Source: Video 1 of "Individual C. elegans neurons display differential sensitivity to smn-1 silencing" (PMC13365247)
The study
The authors silence smn-1, the worm counterpart of the spinal muscular atrophy gene SMN1, by RNAi in chosen neuron types of living C. elegans, and examine those neurons during development and adulthood.

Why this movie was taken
To follow D-type (GABAergic) motor neurons in one smn-1-silenced larva during the L1-to-L2 transition. RNAi is driven by Punc-25S (strain probably DUD2205; not stated for the movie). Pttr-39::mCherry (red) is designed to label both VD and DD neurons, and Pflp-13::GFP (green) DD neurons only, so red alone is expected for VD and red plus green (yellow where they overlap) for DD. GFP in the head also comes from co-injection markers (Pttx-3::GFP, Pchs-2::GFP). In normal worms the six DD neurons arise in the embryo and the 13 VD neurons around the end of L1. Single panel; fed larva in a microfluidic device, epifluorescence, 40x, about 20°C, one image every 15 min; printed clock 0 h to about 22 h 15 min. No scale given.

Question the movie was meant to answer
Which labelled motor neurons are visible, in which colours, and how does this change over the L1-to-L2 transition?

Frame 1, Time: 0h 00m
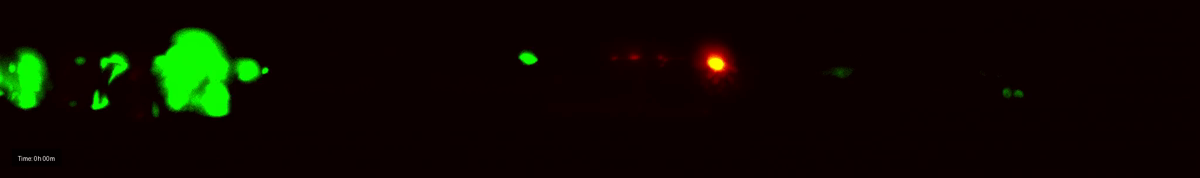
D-type motor neurons release GABA onto body-wall muscle, relaxing one side of the worm as the other contracts. In normal larvae, six embryonic DD neurons first inhibit ventral muscle. Around the L1-to-L2 transition they switch their output to dorsal muscle, while 13 newly born VD neurons take over the ventral side. SMN-1 helps assemble the small nuclear ribonucleoproteins used in splicing, so silencing it from Punc-25S tests whether these neurons can be made, maintain themselves and keep their identity with less of it.

At the start, the cord is sparsely labelled. One mid-body cell carries strong mCherry and GFP together, the signature expected of a DD neuron. A cell nearer the head on the same cord line shows GFP without evident mCherry; it is probably a DD in which Pttr-39 reports weakly or not at all. The dimmer GFP spots toward the tail are harder to assign. The first lies roughly on the cord line and could be another DD, but the paired spots farther back lie about halfway across the body, so they are probably not cord neurons. The mCherry specks just ahead of the double-labelled cell could be neurite or weakly labelled cell bodies. No bright mCherry-only cell is visible, consistent with VD neurons not yet having been born or switched on the reporter. Saturated head GFP, largely attributable to the co-injection markers, obscures whether the rounded bodies just behind it include the most anterior DD.

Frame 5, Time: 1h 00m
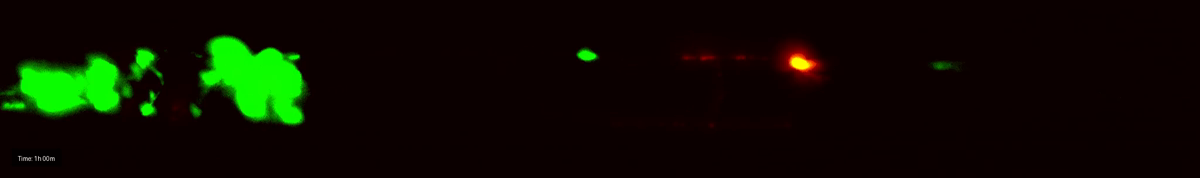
The double-labelled cell now shows the wiring of a D-type motor neuron. From its ventral cell body, a beaded mCherry process appears to run toward the head. A faint commissure leaves this process and crosses the body to a thin mCherry line along the opposite, dorsal side. In normal worms, DD neurons have this layout so that one cell can connect with both ventral and dorsal muscle. The arbor therefore supports the DD identity and makes the specks ahead of the cell more likely neurite swellings than separate cell bodies. The dorsal line was already faintly visible at the start, so its better visibility probably reflects focus and posture rather than outgrowth within an hour. Reporter signal alone cannot show whether synapses have begun switching sides.

The neighbour nearer the head remains GFP-only. The most posterior GFP spots drop from view as the worm shifts, which is not evidence of neuron loss. No mCherry-only VD candidate has appeared.

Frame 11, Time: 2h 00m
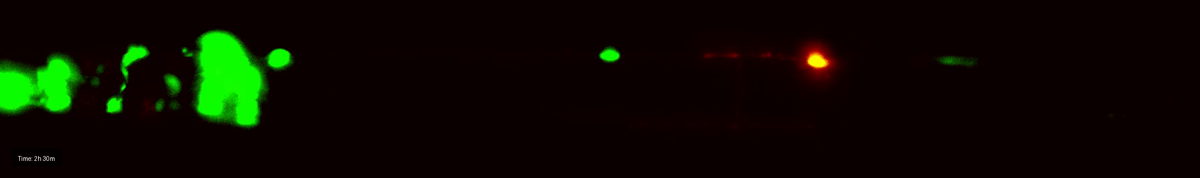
By 2 h 30 min, the labelled set of motor neurons has barely changed. The double-labelled DD keeps its ventral process, commissure and dorsal line, so it maintains its arbor and the activity of both reporters under smn-1 RNAi. Its neighbour toward the head stays GFP-only.

The clearest change is that a rounded GFP-positive body on the ventral side separates from the bright head tissue. The two had overlapped, and the gap opens as the head tissue shifts, while the body keeps a roughly steady distance from the GFP-only neuron. It is therefore probably a pre-existing cell near the front of the ventral cord, plausibly DD1, rather than a newborn one. It lacks evident mCherry, and co-injection-marker expression remains possible.

The dim GFP spot toward the tail alternates between compact and elongated, probably with movement and focus. At 2 h 30 min a trace of mCherry, barely above background, lies on the cord just ahead of it, too weak to call a cell. There is still no clear mCherry-only VD candidate, which could mean unborn cells, a reporter not yet on, or weak labelling.

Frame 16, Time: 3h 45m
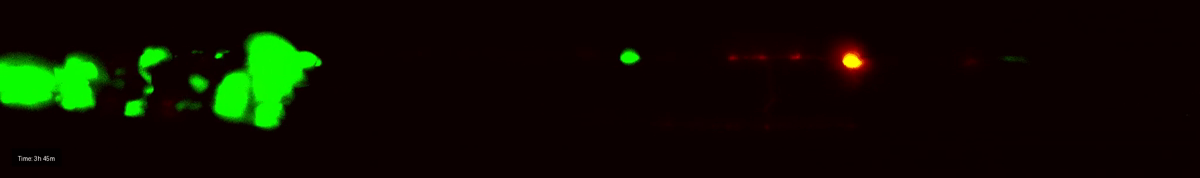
The first mCherry-only candidates are emerging, as expected if young VD neurons are starting to accumulate the Pttr-39 reporter. Behind the double-labelled DD, a faint, diffuse spot becomes discernible by about 3 h and brightens steadily through 3 h 45 min, just ahead of the dim GFP-positive neuron. A second, much fainter mCherry spot appears over the same interval just ahead of the GFP-only neuron and keeps its spacing from it. Both hold their places between the cells as the worm shifts, so they probably belong to the cord. A reporter protein needs time to build up and mature after its promoter turns on, so birth would have come earlier. However, both are much weaker than the DD and could instead be neurite swellings or cells coming into focus. No division is visible.

The DD keeps its commissure and dorsal line. The bead nearest its cell body brightens by about half, more than the larger bead farther ahead, which could reflect mCherry build-up or focus. The GFP-only neighbour is unchanged. The body behind the head, the possible DD1, now shows a small tailward point from 3 h 15 min, perhaps a short process or an overlapping structure; its renewed contact with the head tissue reflects movement.

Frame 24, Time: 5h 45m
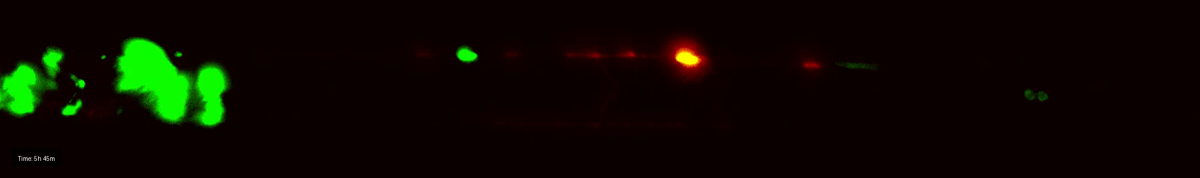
VD-type neurons are probably switching on Pttr-39 at several places along the cord. The mCherry-only candidate behind the double-labelled DD brightens about fourfold into a compact spot over two hours, holding its place just ahead of the dim GFP-positive neuron without gaining evident GFP. That steady build-up makes a passing focus change less likely and fits mCherry accumulating in a young VD, though no division or outgrowth is seen.

The faint spot ahead of the GFP-only neuron strengthens too, and from about 4 h a matching one rises on its tailward side; both are plain from about 5 h and move with that neuron. VD and DD neurons are interspersed along the normal cord, so these are plausible further VDs, although neurite swellings remain possible. Onset is staggered by an hour or more between positions. SMN-1 silencing therefore has not visibly blocked reporter onset, but its timing cannot be judged without a control.

The established DD keeps its arbor. The paired GFP bodies that return to view toward the tail again lie off the ventral cord line, so they are probably not cord DDs. The point beside the possible DD1 becomes a separate spot, weakening the process interpretation.

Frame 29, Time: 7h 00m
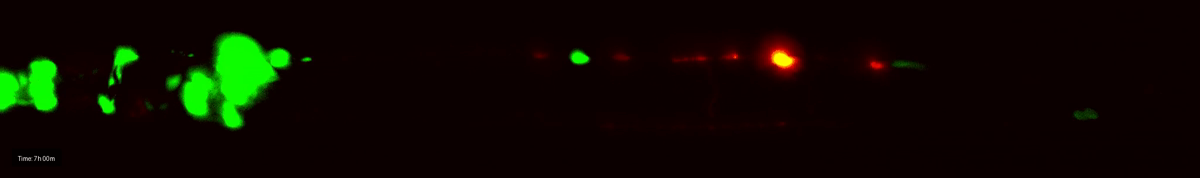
The presumptive VD neurons keep accumulating mCherry, so reporter onset is sustained rather than a brief pulse. The candidate behind the double-labelled DD brightens by more than half as a compact mCherry spot without evident GFP, and the two spots flanking the GFP-only neuron about double while keeping nearly constant spacing from it. Such a shared, steady rise favours cord cells over passing focus effects, although the flanking pair remains much dimmer and swellings cannot be excluded.

The bead just ahead of the DD also gains about half in mCherry, while the two beads farther ahead do not rise in step. A uniform filling of the DD's process would brighten all of them, so a further VD cell body may lie there. A very faint strand just behind the DD comes into view by about 7 h, possibly a new commissure.

The VD candidate draws closer to the DD, but the GFP bodies farther toward the tail do too, so the body has probably shortened or tilted rather than the neuron migrating.

The DD retains its beads, commissure and dorsal line, with no visible degeneration. The possible DD1, hidden by head tissue at 5 h 45 min, reappears at 6 h, again roughly keeping its distance from the GFP-only neuron, which supports a cord position.

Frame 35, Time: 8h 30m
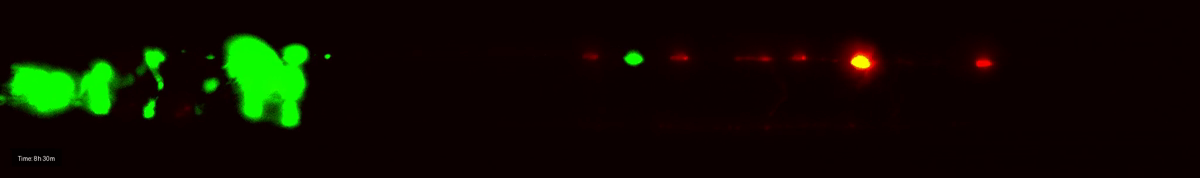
The VD programme keeps advancing by reporter build-up in cells already marked. The candidate behind the double-labelled DD becomes a rounder, stronger mCherry body, still without evident GFP. Of the two spots flanking the GFP-only neuron, the headward one gains more than half in mCherry and the tailward one about doubles. Their persistence and growth strengthen the VD reading, though cell-body identity is surest for the first.

The faint strand just behind the DD recurs through the interval, beside a very faint mCherry spot on the cord, and near 8 h another barely visible strand starts to show beside the headward flanking spot. These could be new commissures, which in normal D-type neurons run from an anterior ventral process to the dorsal cord, but they are near background. The DD keeps its own arbor.

The candidate's spacing from the DD recovers by 7 h 15 min, supporting body shortening rather than migration at 7 h. The dim elongated GFP body behind the candidate slides relative to it, so this body may not be a cord DD either. Its disappearance by 8 h 30 min follows repeated fading when the worm shifts tailward, so it is not evidence of cell loss.

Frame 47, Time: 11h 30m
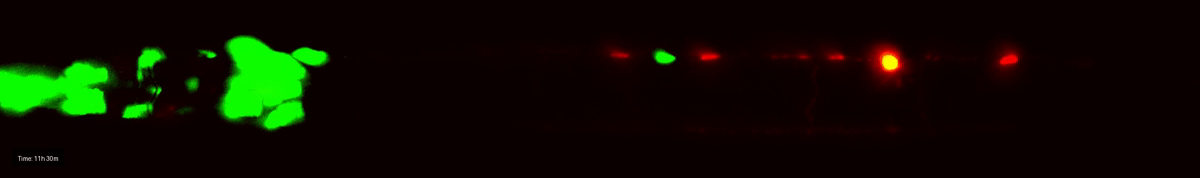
The D-type motor neurons continue a slow build-up rather than a second wave of reporter onset. The VD candidate behind the double-labelled DD is a larger mCherry body by 11 h 30 min, still without evident GFP, and both spots flanking the GFP-only neuron brighten by about half, the tailward one staying stronger. This fits VDs accumulating mCherry under smn-1 RNAi.

Their arbors begin to show as well. The strand just behind the DD recurs, a second beside the headward flanking cell becomes clear from about 9 h 45 min, and a third, fainter one farther ahead is discernible by about 11 h. The mCherry line on the dorsal side, at first confined to the DD's own stretch, now extends faintly headward past the GFP-only neuron and tailward past the DD. Outgrowth and slow filling of existing axons would look alike here. A near-background spot appears intermittently behind the candidate. The DD keeps its arbor; its neighbour still lacks evident mCherry.

Neuron spacing shrinks at 9 h 30 min, then recovers as the body lengthens. The dim tailward GFP bodies return only at 9 h 30 min to 10 h, confirming that their earlier disappearance was not loss.

The possible DD1 is large and saturated, but it moves almost in step with the GFP-only neuron while the head lobe on the opposite side moves independently, which favours a cord cell over pharyngeal tissue.

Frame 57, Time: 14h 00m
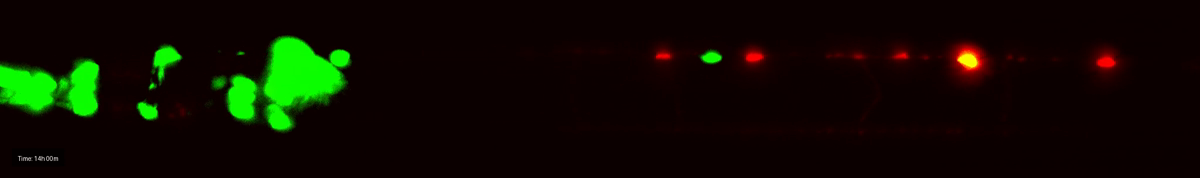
The presumptive VD neurons keep strengthening Pttr-39 expression, and no new position clearly joins the set. The candidate behind the double-labelled DD stays bright with mCherry and lacks evident GFP. The tailward of the two spots flanking the GFP-only neuron becomes compact and nearly as strong, so it now looks more like a VD cell body than a neurite swelling. The headward spot is dimmer but gains about half again. The bead just ahead of the DD stays several times brighter than the front bead of that row, keeping open that it is another VD cell body.

The DD keeps both reporters, its beads, commissure and dorsal line. The strand just behind it, the one beside the headward VD candidate and the fainter one farther ahead all recur at fixed places along the cord, making additional commissures likely. These neurons thus show no degeneration under smn-1 RNAi. Spacing between them increases unevenly by 14 h, consistent with stretching and possibly growth rather than independent migration.

The possible DD1 again holds a nearly steady distance from the GFP-only neuron while the head tissue and opposite lobe shift separately, which supports a cord position.

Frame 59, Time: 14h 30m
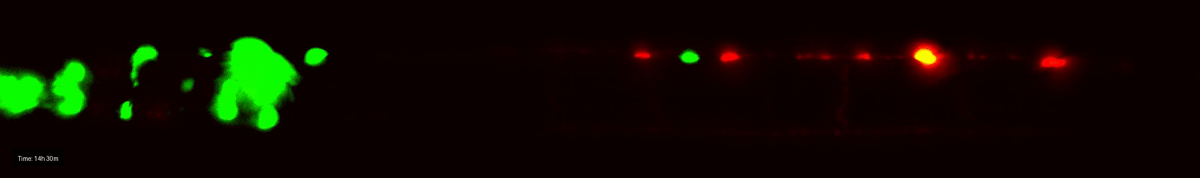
The D-type motor neurons hold their pattern over this half hour, with no clear reporter onset or loss. The presumptive VDs stay mCherry-only, the double-labelled DD keeps both reporters, and its neighbour stays GFP-only. The DD's commissure remains continuous to the dorsal line, straightening as the worm changes posture, so the arbor is still intact under smn-1 RNAi.

The mid-body neurons draw about 8% closer together within 15 minutes and stay so. This is too fast for migration and fits body shortening. Even in this shortened state, though, the GFP-only neuron and the DD lie about a tenth farther apart than in the first hours, so slow growth probably underlies part of the wider spacing at 14 h. The VD candidate's longer outline at 14 h 30 min is probably movement or focus.

The possible DD1 now stands clear of the head tissue. Its distance from the GFP-only neuron dips and recovers while its spacing from the opposite lobe also varies, so it is not locked to that lobe; a cord position remains plausible.

The strongest "bead" just ahead of the DD is compact enough to be another VD cell body, though a swelling cannot be excluded.

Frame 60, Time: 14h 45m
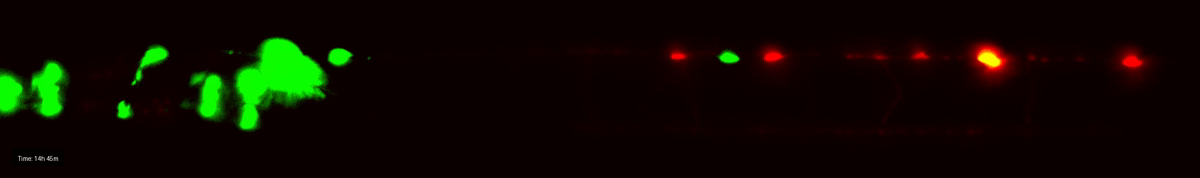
The larva's body lengthens again, carrying its D-type motor neurons apart without changing their identities or reporter pattern. From the GFP-only neuron back to the VD candidate behind the double-labelled DD, every gap widens by about a tenth within 15 minutes. Such even, rapid spreading fits muscle relaxation or a posture change after the shortening at 14 h 30 min, rather than migration or growth.

The presumptive VDs stay mCherry-only and the DD keeps both reporters. Its commissure bends again but still reaches the dorsal line, so the arbor tolerates the stretch under smn-1 RNAi. The faint strands behind the DD, beside the headward VD candidate and farther ahead all cross toward the dorsal line, and a fourth is just detectable behind the tailward flanking cell. The strongest bead spreads in proportion with the cells, which does not separate cell body from swelling.

The possible DD1 shifts tailward while the opposite lobe moves headward, further weakening a link to that lobe. However, it moves much like the large adjacent GFP mass, so its identity remains open.

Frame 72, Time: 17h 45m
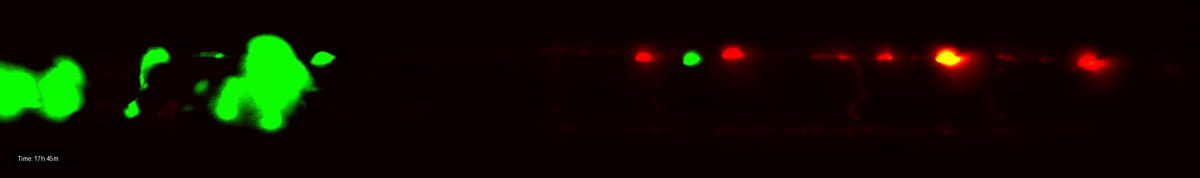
The larva falls nearly still, as worms do in lethargus, the sleep-like state before a moult. From 14 h 45 min to 17 h 30 min the gap between the GFP-only neuron and the double-labelled DD stays almost fixed, apart from one brief shift at 15 h 30 min; from 16 h the whole worm, head tissue included, hardly moves for 90 minutes. In other larvae, lethargus brings about two hours of quiescence and halted growth (PMC9170734), interrupted by brief bouts of motion (PMC4099128). This is probably such a pause, but shed cuticle and feeding cannot be seen, and which moult it would be is uncertain. It ends with body shortening at 17 h 45 min.

The presumptive VDs go on accumulating mCherry meanwhile. The headward candidate becomes rounder and brighter, favouring a cell body. The strands behind the DD, beside the headward candidate and farther ahead strengthen and nearly span the body, and a fourth, between the tailward flanking cell and the DD's front beads, becomes discernible. These are probably commissures filling with mCherry; no growing tip is seen. D-type neurons normally send one process headward before it turns dorsally (PMC8788504). Each strand lies a similar distance ahead of one mCherry body, the strongest bead included, so that bead is probably a VD cell.

No GFP appears in the VD candidates, and the DD keeps both reporters and its commissure. The possible DD1 repeatedly shows a tapered tailward tip, perhaps a short process.

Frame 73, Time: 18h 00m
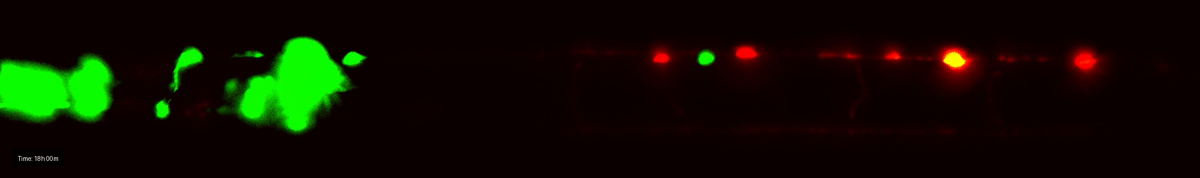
The larva shortens along its length, packing its D-type motor neurons closer together without changing which reporters they express. The front of the worm moves tailward while the VD candidate behind the double-labelled DD barely moves, and every gap from the possible DD1 back to that candidate narrows by roughly 3–8%. A shift this quick and shared fits body-wall muscle contraction or a posture change rather than neuronal migration.

The presumptive VDs remain mCherry-only, the double-labelled DD keeps both reporters, and its neighbour stays GFP-only. The VD candidate behind the DD looks rounder, probably because of less movement blur rather than a change in the cell. The DD's commissure and the fainter strands beside it and near the headward VD candidate all persist, so the arbors show no visible breakage under smn-1 RNAi.

The possible DD1 keeps its tapered tip, but it moves with the adjacent head mass, so its identity stays unresolved.

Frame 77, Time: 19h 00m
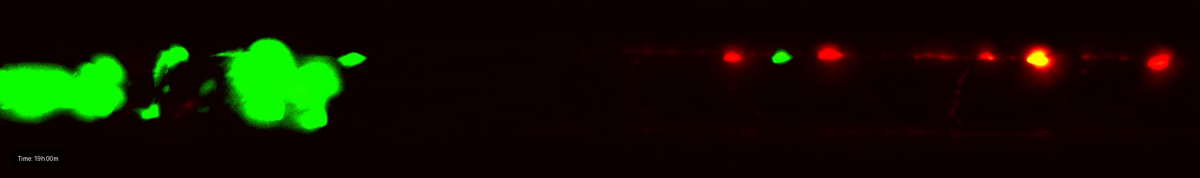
The larva lengthens quickly and then shortens only in part, carrying its D-type motor neurons along without visibly changing their number or identity. By 18 h 15 min the gaps from the possible DD1 back to the VD candidate behind the double-labelled DD widen by roughly 10–25%. By 19 h the gaps around that DD shrink again, while the possible DD1 stays far ahead of the GFP-only neuron. Such fast, uneven spacing probably reflects different muscle length or posture along the body, not migration or growth.

The stretched or doubled cell outlines at 18 h 30 min are movement blur rather than division. Presumptive VDs stay mCherry-only, and the VD candidate's absence at 18 h 45 min is the worm leaving view. The DD's commissure bends repeatedly without visible breakage; the fainter strands recur.

At 18 h 30 min and 19 h the possible DD1 moves with the GFP-only neuron while the opposite lobe does not follow, weakening my 18 h reading that it moves with the head mass and favouring a cord position.

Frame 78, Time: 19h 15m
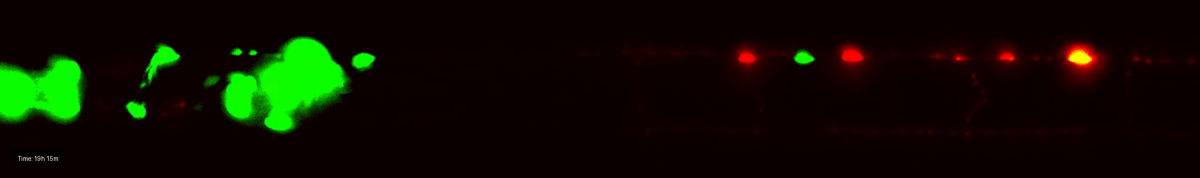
The larva stretches again, mainly around the double-labelled DD, and its D-type motor neurons are carried along without changing reporter identity. The DD shifts tailward about three times as far as the headward VD candidate, so the strongest bead-to-DD gap widens by roughly two-fifths while the gap from the GFP-only neuron to its tailward VD neighbour stays nearly constant. Such local stretching within 15 minutes probably reflects muscle state or posture, not migration. The bead's altered distance from the DD does not show whether it is a separate VD cell or a swelling. The VD candidate behind the DD has been carried out of view, not lost.

The DD's commissure and dorsal line persist, as do fainter strands behind the DD, beside the headward VD candidate and ahead of it. The arbors therefore show no visible breakage under smn-1 RNAi.

The possible DD1 moves slightly tailward with the cord, while the front head mass and opposite lobe move headward. This again favours a cord position over pharyngeal tissue, without proving DD identity.

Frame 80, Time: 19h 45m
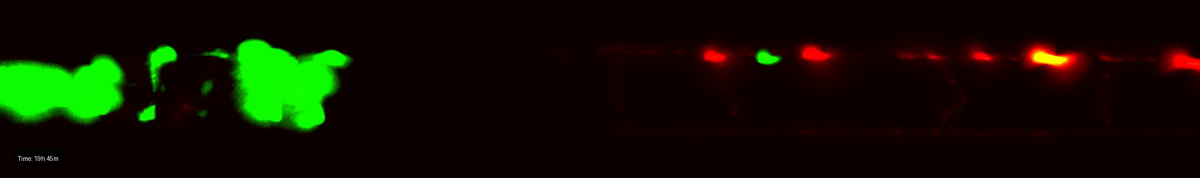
The mid-body shortens and then partly lengthens, moving the D-type motor neurons without changing their reporter identities. By 19 h 30 min the gap between the strongest bead and the double-labelled DD shrinks by about a quarter, then largely recovers by 19 h 45 min, while the gap from the GFP-only neuron to its tailward VD neighbour barely changes. This rapid reversal supports local body deformation over neuronal migration or growth.

The VD candidate behind the DD is back in view, bright with mCherry and without evident GFP, confirming that it had not been lost. Elongation of this cell and the DD at 19 h 45 min is probably movement blur, not division. The DD's commissure bends differently but still crosses toward the dorsal line, and the fainter strands recur, so no breakage is visible under smn-1 RNAi.

The possible DD1 moves headward with the GFP-only neuron while the front head tissue and opposite lobe move tailward. Its renewed contact with the head mass is therefore overlap, and a cord position gains further support, though its lack of evident mCherry leaves DD identity unproven.

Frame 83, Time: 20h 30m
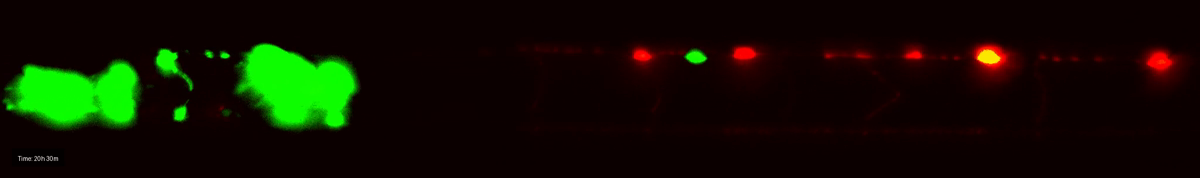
The ventral cord slides back and forth past the pharynx without altering which reporters its D-type motor neurons express. The GFP-only neuron shifts headward by 20 h, back by 20 h 15 min and headward again by 20 h 30 min, while the bulbous head tissue does not follow. The possible DD1 keeps almost the same distance from that neuron through 20 h 15 min, even as it passes over the head mass. Its disappearance at 20 h 30 min fits the same spacing placing it within that mass. This strongly favours a cord position, though DD identity stays unproven without mCherry.

The gap from the double-labelled DD to the VD candidate behind it widens, narrows and widens again, as expected from reversible body deformation. The candidate, round again at 20 h 30 min, still lacks evident GFP, supporting blur rather than division at 19 h 45 min.

The row of mCherry beads behind the DD stays as bright as before and looks sharper at 20 h 30 min because blur has fallen. It runs between the strand behind the DD and the VD candidate farther back, where that cell's headward process would be expected, so the beads are probably swellings along it. The commissures persist.

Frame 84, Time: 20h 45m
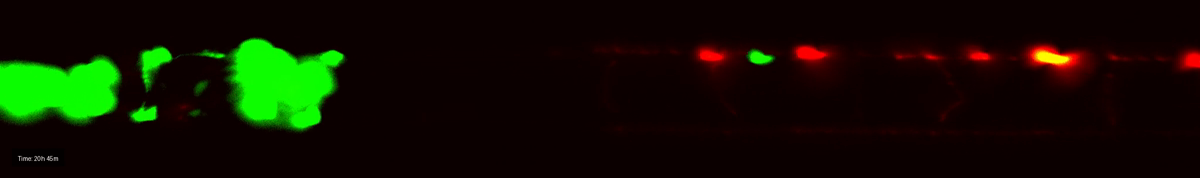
The ventral cord slides tailward past the head organs again, and its D-type motor neurons keep their reporter identities. From the headward VD candidate to the double-labelled DD, every cell moves by nearly the same amount, so their spacing barely changes. The VD candidate behind the DD moves only about half as far, closing that gap by roughly 15% (approximate, as this cell is partly out of view). That segment has probably shortened while the stretch ahead was carried along. The stretched outlines of several cells are probably movement blur.

The possible DD1 re-emerges from behind the head mass, close to where its earlier spacing from the GFP-only neuron predicted. Meanwhile the rear of that mass and the opposite lobe shift headward. Its absence at 20 h 30 min was therefore overlap, and a cord position is now well supported; without evident mCherry, DD identity remains unproven.

The DD's commissure and the fainter strands travel with the cord, showing no visible breakage under smn-1 RNAi.

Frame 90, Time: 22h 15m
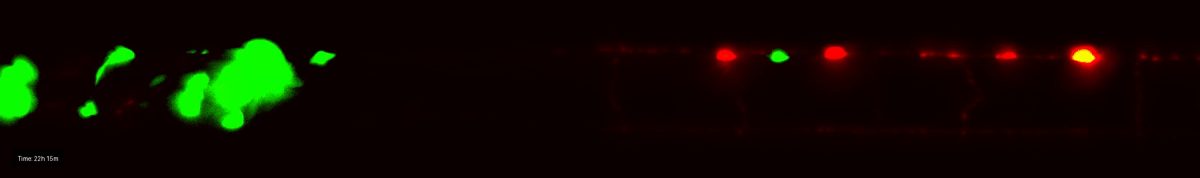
The D-type motor neurons end the recording with settled identities: the cord stretches and relaxes, but no labelled cell is added or visibly lost. The gap from the strongest bead to the double-labelled DD falls by about a quarter by 21 h, stays short until 21 h 45 min, then re-expands by 22 h 15 min, which fits local body deformation. That final stretch carries the VD candidate behind the DD out of view; it was still mCherry-only at 22 h.

At 22 h 15 min the head mass swings far headward while the possible DD1 barely moves, leaving it as a small tapered body on the cord line, so pharyngeal tissue is very unlikely. It and the other GFP-only neuron never gain evident mCherry, so probable DDs can escape the expected double label, perhaps through weak or mosaic Pttr-39 expression.

The presumptive VDs, the DD commissure and the fainter strands persist, and the mCherry line on the dorsal side now runs continuously between them, about twice as long relative to cell spacing as in the first hours. The labelled D-type arbors thus form the normal ladder-like pattern. No degeneration is visible under smn-1 RNAi, though subtler defects or delays cannot be judged without a control.

